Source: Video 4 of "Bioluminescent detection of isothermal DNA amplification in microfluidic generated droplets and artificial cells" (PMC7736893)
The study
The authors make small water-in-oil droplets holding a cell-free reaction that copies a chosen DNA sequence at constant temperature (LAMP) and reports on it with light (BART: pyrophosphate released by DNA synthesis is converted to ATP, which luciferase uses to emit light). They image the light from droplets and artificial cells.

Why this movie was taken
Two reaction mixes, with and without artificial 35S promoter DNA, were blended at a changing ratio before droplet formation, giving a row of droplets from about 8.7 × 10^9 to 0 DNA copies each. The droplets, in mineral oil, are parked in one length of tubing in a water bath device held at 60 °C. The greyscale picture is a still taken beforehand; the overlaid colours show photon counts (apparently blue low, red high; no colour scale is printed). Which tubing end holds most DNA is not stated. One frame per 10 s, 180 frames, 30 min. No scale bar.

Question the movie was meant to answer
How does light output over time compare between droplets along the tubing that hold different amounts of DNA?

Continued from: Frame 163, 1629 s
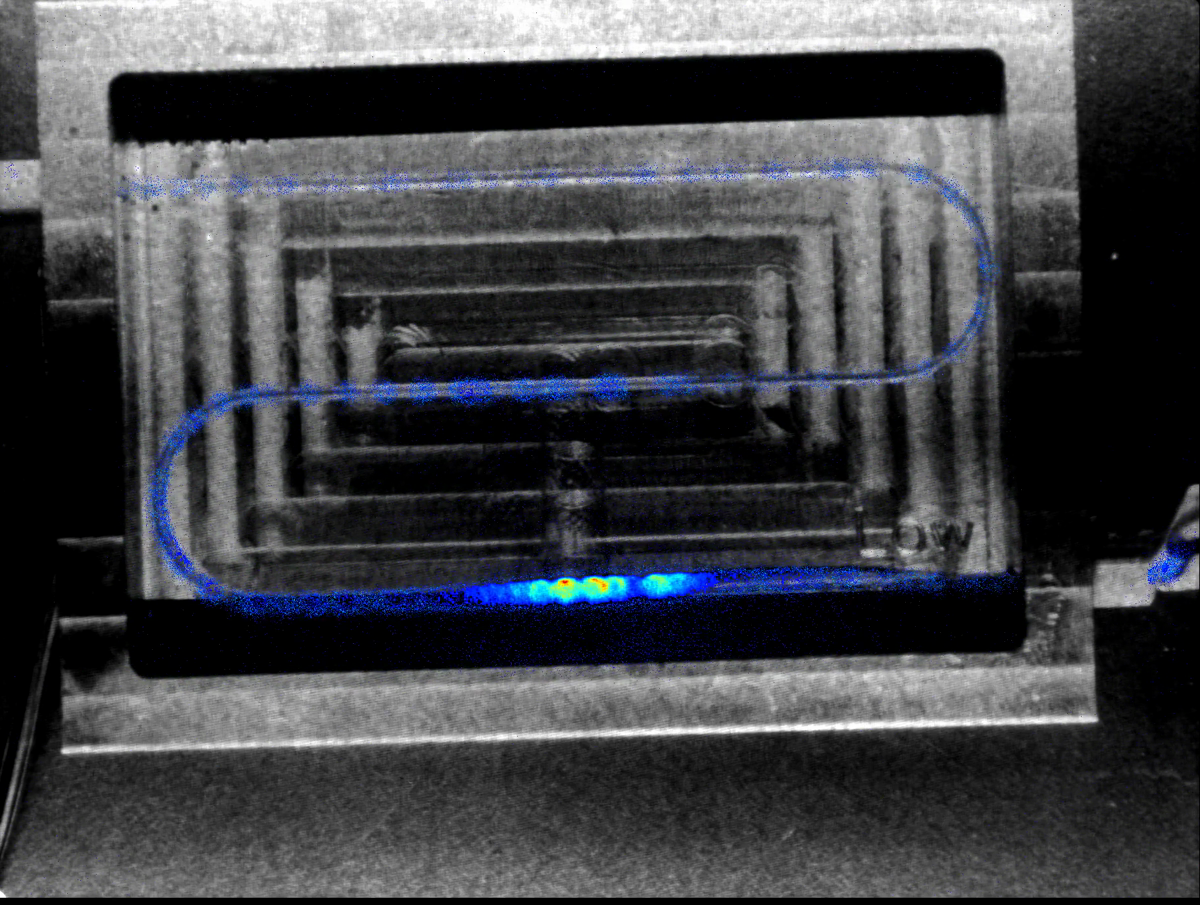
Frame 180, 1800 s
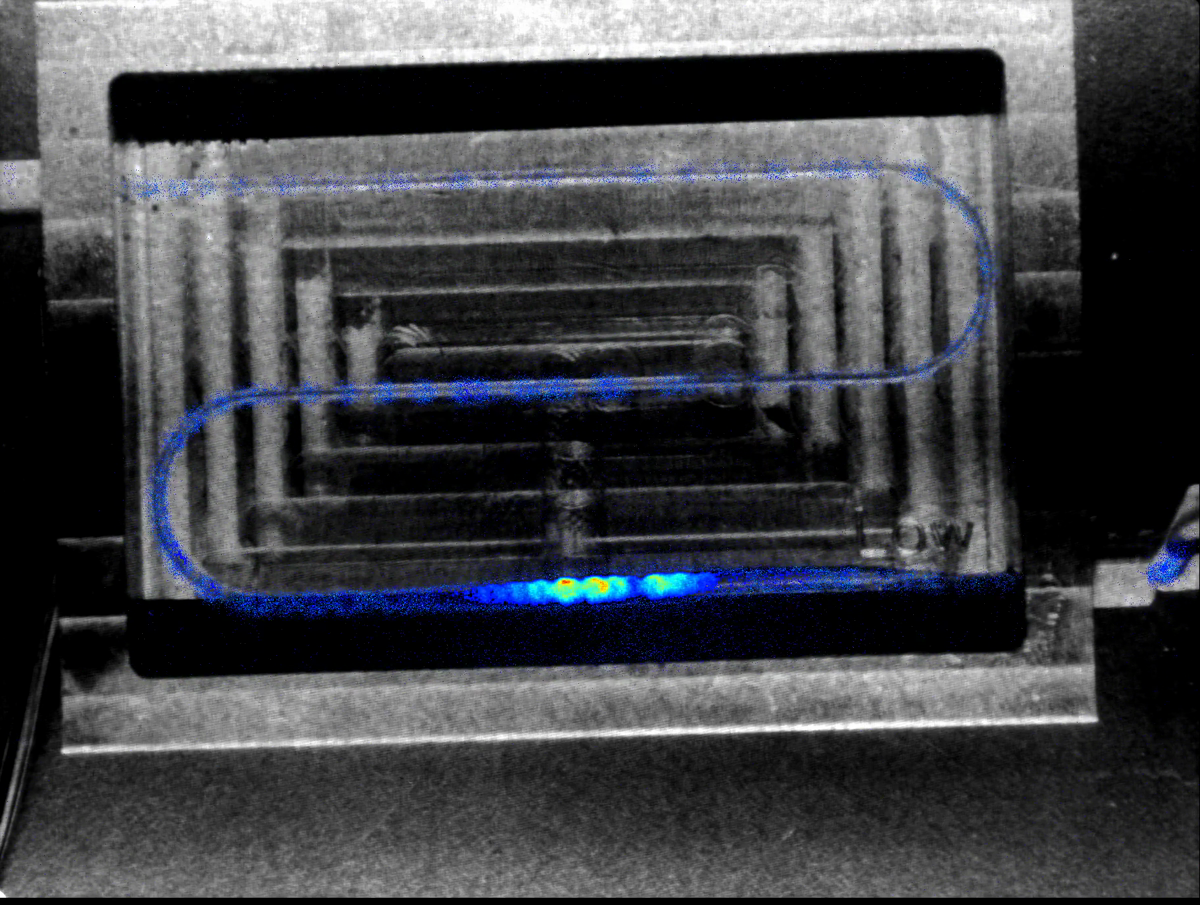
The last active reactors are approaching a steady state: over almost three minutes the two central droplets keep their strong output, and no reactor clearly lights up ahead of the leading droplet. The slow exchange of output I described at 1629 s has slackened but not stopped, since the droplet on the bend side loses a further fifth or so and the leading droplet gains a few per cent. In the central droplets luciferase is probably working at a constant rate, either because slow DNA synthesis replaces the ATP it spends or because it is drawing on a large ATP store; light alone cannot tell these apart.

Across the 30 min, peaks came early and collapsed fast in the outer half of the row, then came later, weaker and longer toward "Low", where droplets never rose above their early background glow. This fits falling template delaying amplification. Position did not set the order strictly, however, and without a confirmed copy number for each droplet, temperature and blending remain possible contributors.

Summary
Each droplet is an isolated reactor in which LAMP copies DNA and BART turns the released pyrophosphate into ATP for luciferase, so light reports DNA synthesis until late-stage shutdown. Luciferase glowed along the whole row at 0 s and brightened to an early maximum, at about 10–50 s along most straight stretches and 50–130 s in the bends and towards the tubing ends, then faded. That shared burst, seen even near "Low", was probably background use of dATP during warming. From about 110–150 s the outer run, led by its middle, and then the first bend brightened while the second bend and far run faded, which probably marks DNA-driven ATP production. Mid-outer-run droplets peaked first and were collapsing by 241 s, the tubing end and first bend at about 310–320 s, and the second bend at about 400–505 s. Activity then advanced ever more slowly along the far run toward "Low", and was still lit at 1800 s. Collapse probably reflects APS exhaustion followed by pyrophosphate inhibition of luciferase (PMC2994769). Droplets nearest "Low" glowed early but never showed a later BART peak.

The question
The movie answers it partly. If "Low" marks the DNA-poor end, droplets with more DNA peak earlier and collapse in 20–40 s, while droplets with less peak later, more weakly and for minutes; those nearest "Low" show only background. The paper's control movies agree: droplets with DNA peak together at 130–140 s and switch off, and droplets without it keep a steady faint glow for 30 min. The movie cannot give a copy-number calibration: no droplet has an assigned DNA count, the highest counts are clipped, and the order is not strictly positional, since collapse began midway along the outer run and spread both ways.

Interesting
First, long-lived light in the last active droplets (945–1800 s) contrasts with the rapid collapse on the outer run. Slow synthesis, with APS still converting pyrophosphate, or a large ATP store could explain it; broad peaks are also described for non-specific amplification (PMC2994769), though the flat template-free control argues against that. I am sure of the contrast, unsure of the cause. Imaging a DNA dye alongside BART, with and without extra APS, would separate the first two; sequencing the product would test for non-specific priming.

Second, neighbouring droplets fired out of order, and collapse spread both ways along the outer run. The early burst also peaked later near several device edges, which supports delayed warming there, but middle-run droplets near the second bend collapsed before central ones, which does not. Uneven blending could matter; droplet volume probably matters less. I am confident of the order only. A row with uniform DNA, thermal mapping and a tracer dye in one mix would tell them apart.

Third, the early burst included apparently DNA-poor droplets, so it probably reflects dATP use and warming (moderately sure). The template-free control shows no such burst, so it may depend on how this row was heated. Polymerase-free droplets, preheating and a dATP analogue that luciferase does not use would test this, and would show whether it masks early amplification.

